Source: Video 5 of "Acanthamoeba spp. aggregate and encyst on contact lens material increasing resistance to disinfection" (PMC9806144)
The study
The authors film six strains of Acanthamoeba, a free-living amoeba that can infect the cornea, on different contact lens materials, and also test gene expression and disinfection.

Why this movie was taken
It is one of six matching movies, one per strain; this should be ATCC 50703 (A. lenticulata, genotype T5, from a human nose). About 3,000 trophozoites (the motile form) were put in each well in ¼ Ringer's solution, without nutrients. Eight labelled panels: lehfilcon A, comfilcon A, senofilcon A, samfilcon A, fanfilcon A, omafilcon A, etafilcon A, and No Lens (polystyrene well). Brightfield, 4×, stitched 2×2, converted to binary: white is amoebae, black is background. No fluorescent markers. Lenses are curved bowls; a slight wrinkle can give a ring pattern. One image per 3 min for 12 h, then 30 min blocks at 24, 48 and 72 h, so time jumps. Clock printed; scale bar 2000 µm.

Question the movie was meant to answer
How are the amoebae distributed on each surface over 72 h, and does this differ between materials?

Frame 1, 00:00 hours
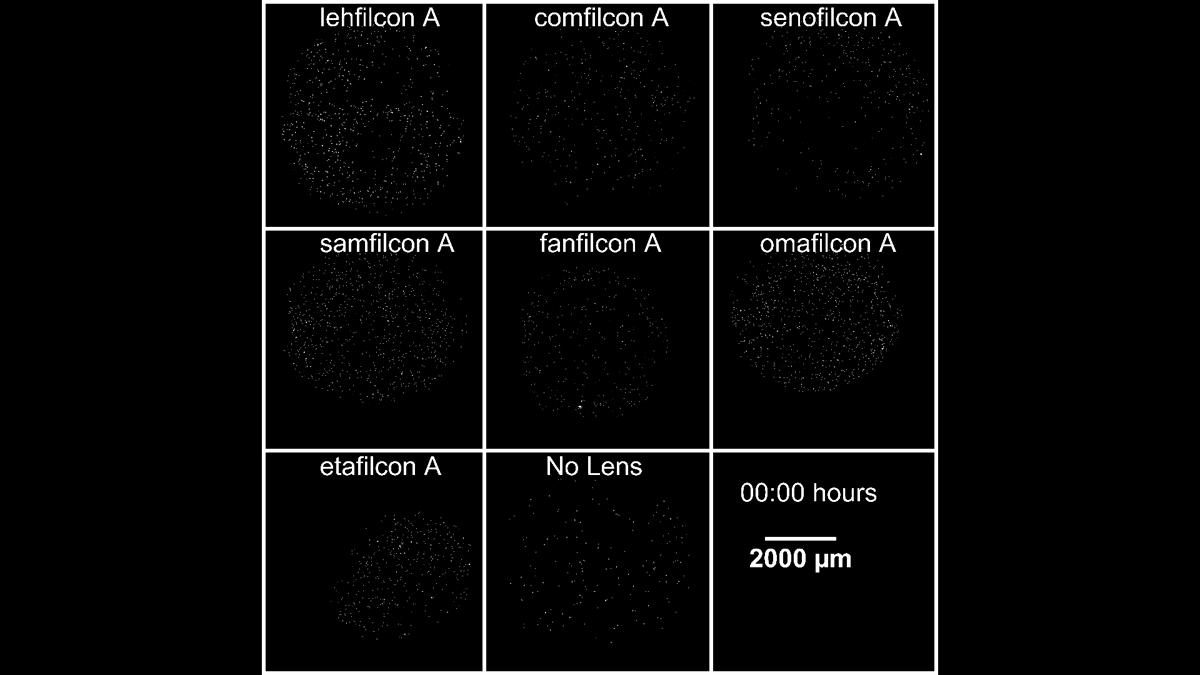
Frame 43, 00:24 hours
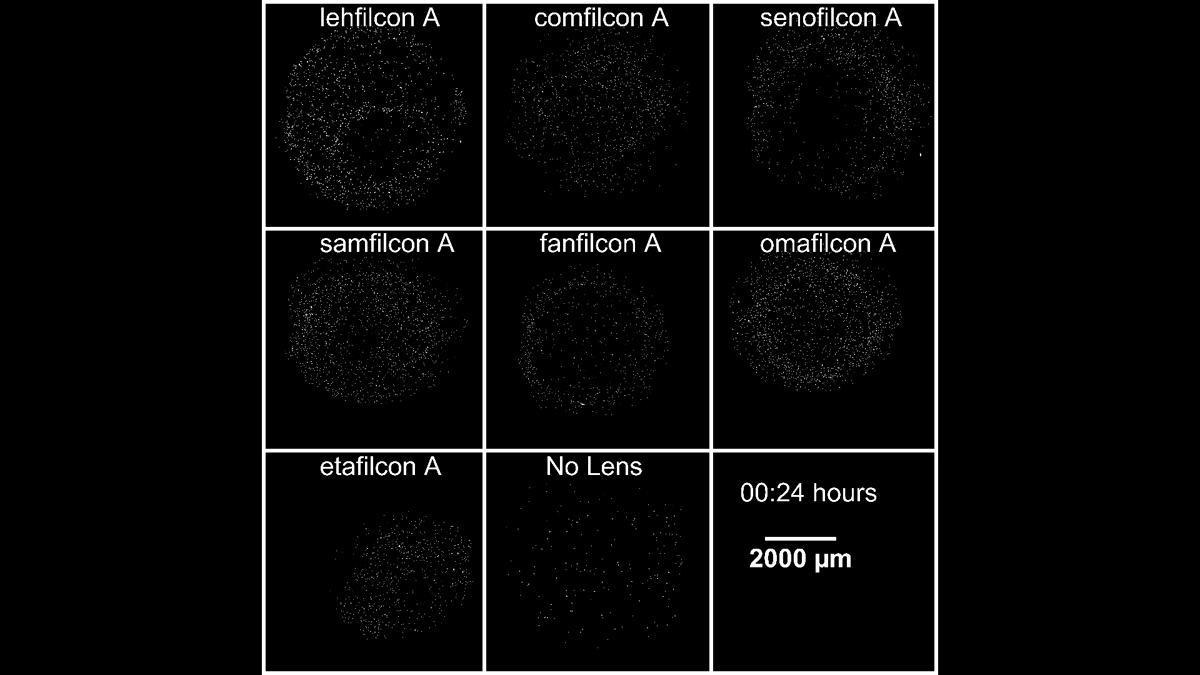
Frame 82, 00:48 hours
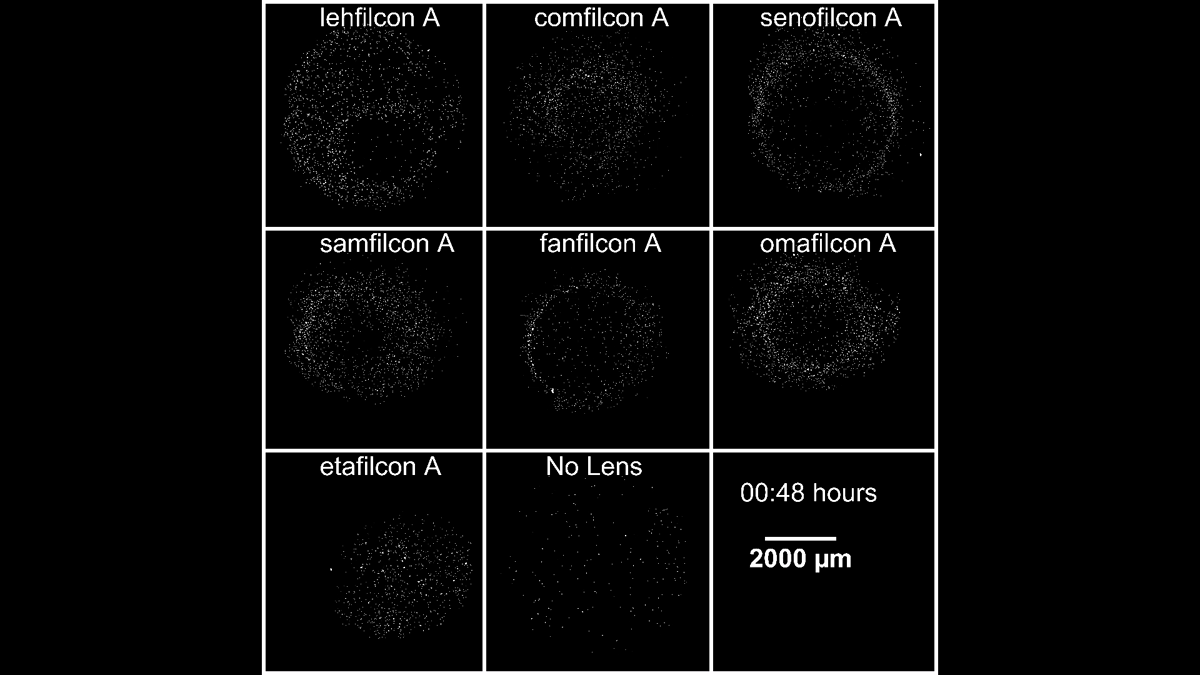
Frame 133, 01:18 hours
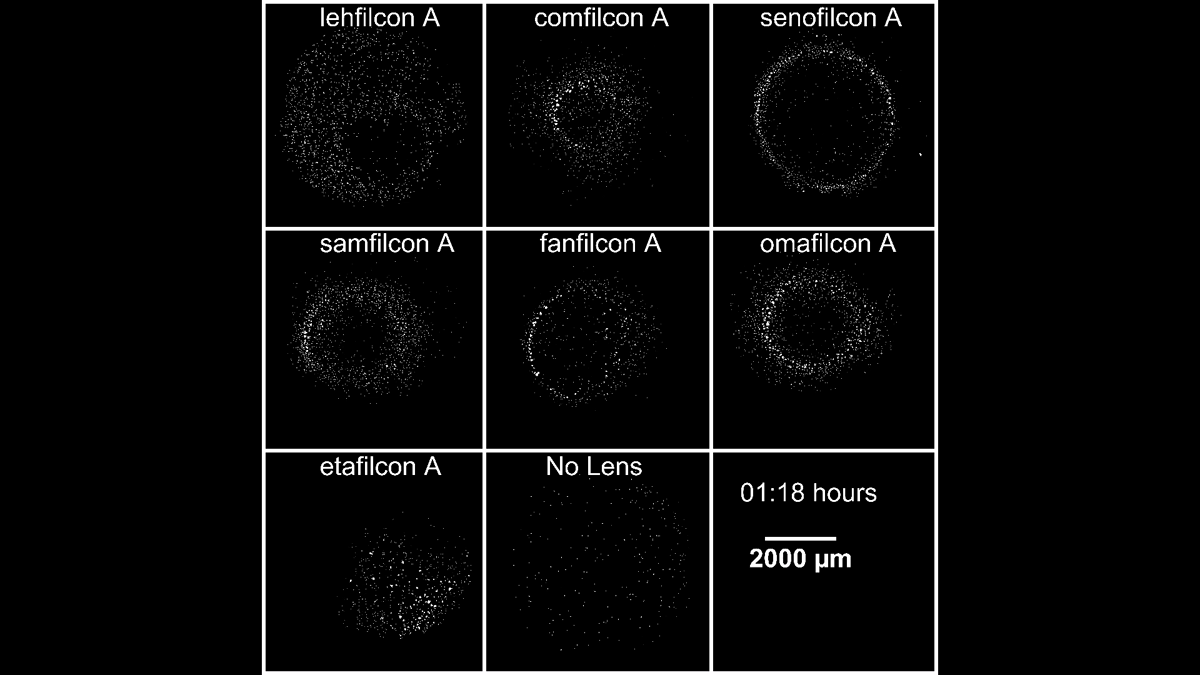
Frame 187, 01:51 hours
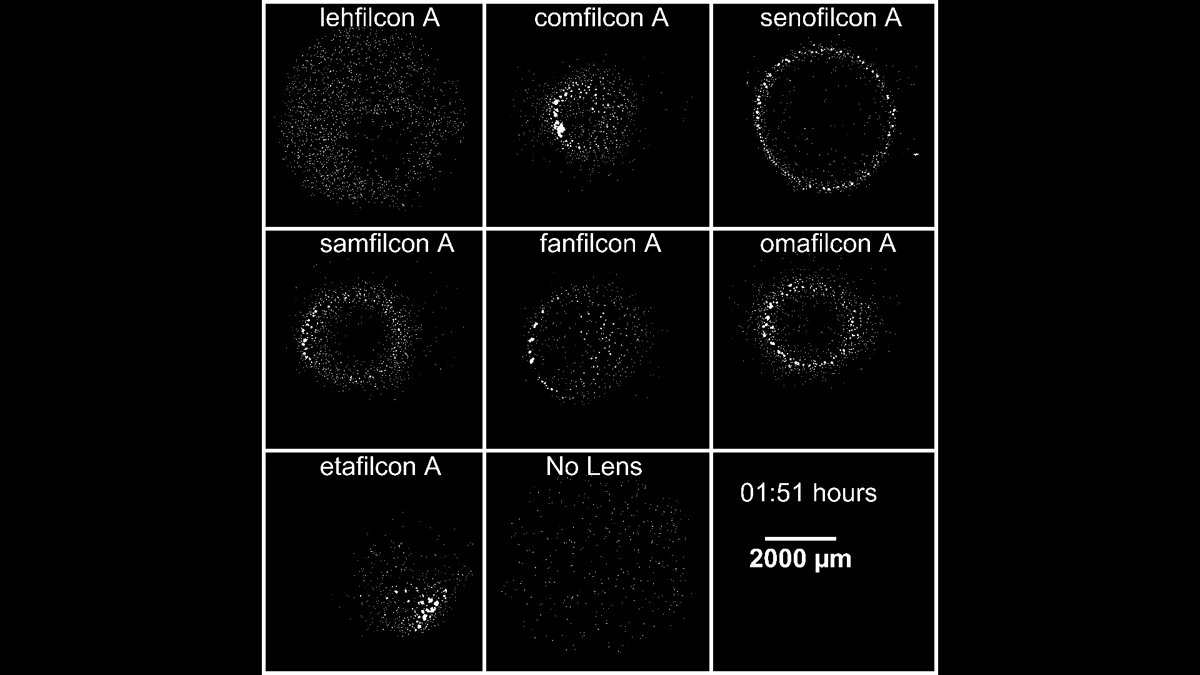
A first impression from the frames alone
Densely populated lehfilcon A never forms large aggregates for 72 h, even where its cells line up. Seen: lehfilcon A starts with one of the densest populations. Its cells gather along a disc edge early and along arcs at 72 h, yet stay separate, while six other lenses clump from about 1 h. Crowding and guided alignment are therefore not sufficient for aggregation. Inference: this surface may weaken cell-cell attachment, or give each cell a grip that competes with it. Its surface was reported to bind few bacteria (PMC10056565, from the notes), so simple strong grip is not the obvious explanation. An active change in amoeba surface adhesins on contact is a more novel possibility. One well cannot separate material from lens shape.

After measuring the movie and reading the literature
Amoebae stay single on one lens material
On the contact lens material lehfilcon A, Acanthamoeba kept without food form no large clumps over three days, while the same amoebae begin to clump within two hours on six other lenses; this is real and repeatable but is already the headline result of the paper that published the movie.

The cause of this pattern cannot be tested from these movies: nobody here measured grip, cell-cell contact or flat matched discs. The pattern itself is real.

Amoebae kept without food began to clump on 6 of 6 other lens materials between 1.0 and 1.8 h. On lehfilcon A the largest connected object over the whole movie was 14 pixels, against 5 on bare polystyrene and 150 to 358 on the other lenses. Small clusters cannot be seen, because a decoded pixel is about one cell wide. The effect holds in 4 of 4 other strain movies opened, with one brief 34-pixel merger in Video 1. It is not unique: etafilcon stays mostly single in three of those movies.

The claim that crowding is not sufficient holds in part. At fine scale, lehfilcon reached 185 cells/mm2 without clumping, while comfilcon, fanfilcon and etafilcon clumped from 155 to 174. Samfilcon and senofilcon were denser first, omafilcon about equal. At a coarser scale only fanfilcon and etafilcon clumped from lower density. The late arcs on lehfilcon (up to 161) beat only etafilcon, so they add little. The cells are not simply frozen: the lehfilcon pattern rearranges within half an hour even at 72 h, while a comfilcon clump stays put.

Weakened attachment or altered adhesins remain untested. The simplest reading is that other lenses trigger clumping and lehfilcon A, like polystyrene, does not (about 65%). The paper says clumps made elsewhere come apart on both surfaces, and Video 7 shows one clump shedding cells on lehfilcon, though a core remains. The polystyrene comparison is weakened by its lower cell density, and lens shape probably contributes.

All of this is the source paper's central result. Figures 2 to 6 show it for six strains with six replicates each, and Figure 8 compares gene expression. The worry about a single well is answered there for lens type, though curved lenses still confound material with shape. Low bacterial adhesion to this lens is reported separately; both papers come from Alcon, which makes it.

One practical point: 7 of 7 lens panels here match the PRA-115 images in Figure 5C by eye, and Video 6 matches ATCC 50703 in Figure 5B. The text says etafilcon hardly clumps in 50703, yet here it clumps strongly. The two movies or captions appear swapped. The lehfilcon result is unaffected.

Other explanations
1. Lehfilcon weakens cell-cell attachment. For: 1 clump in 1 movie loses cells on it. Against: the paper says the same occurs on polystyrene; a core remains. No adhesion test. About 15%.
2. Stronger grip competes with cohesion. For: adhesion-cohesion balance is a known idea for spheroids (PMC5340403). Against: low bacterial adhesion is reported for this lens, but bacteria are not amoebae. Untested; about 15%.
3. Lens shape gathers cells on other lenses. For: clumping lenses collect into rings or crescents while lehfilcon keeps a broad disc, and 4 of 6 lenses were denser at the coarse scale before clumping. Against: comfilcon clumped from lower fine-scale density, fanfilcon and etafilcon from lower density at both scales; the paper averages six replicates in each of six strains. About 15% as main cause, likely a contributor.
4. Cells immobile, dead or encysted on lehfilcon. Against: the pattern decorrelates within half an hour even at 11 and 72 h, while the comfilcon clump in the same images does not, and the paper reports active trophozoites to 72 h. Under 3% as cause; some single cells may be cysts.
5. Threshold artefact hiding large clumps. Against: the same measure finds them in 6 of 6 other lenses. Under 3%. Small clusters remain possible.

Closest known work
Nearest, opened: PMC9806144 (source): same wells and same result, replicated and tested. Left as new: only the local-density comparison (3 of 6 lenses at fine scale, 2 of 6 at coarse scale), which is a small addition, and the apparent video label swap.
PMC10056565 (opened, passages): Pseudomonas adhesion to lehfilcon A and its PMPC surface; bacteria, not amoebae.
PMC5340403 (opened, passages): cell-substrate versus cell-cell balance in liver organoids; general principle.
PMC9861737, PMC5417443 (abstracts in search only): Serratia adherence to lenses; mannose-mediated adhesion of A. castellanii.

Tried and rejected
A check counted grid lines as blobs in other movies; redone; Video 4 in a check used a wrong grid, replaced by a check. First density and motility script timed out, rerun; its 48 h correlations were discarded as unusable. Rejected: that 72 h arcs prove crowding without clumping (denser than only 1 of 6 pre-clumping peaks). Rejected: that lehfilcon is unique; etafilcon stays mostly unclumped in Videos 1 (max 25 px), 2 (17) and 4 (26), and in Video 6 senofilcon and omafilcon are down to 7 px at 12 h. Three further searches found nothing closer than the source.

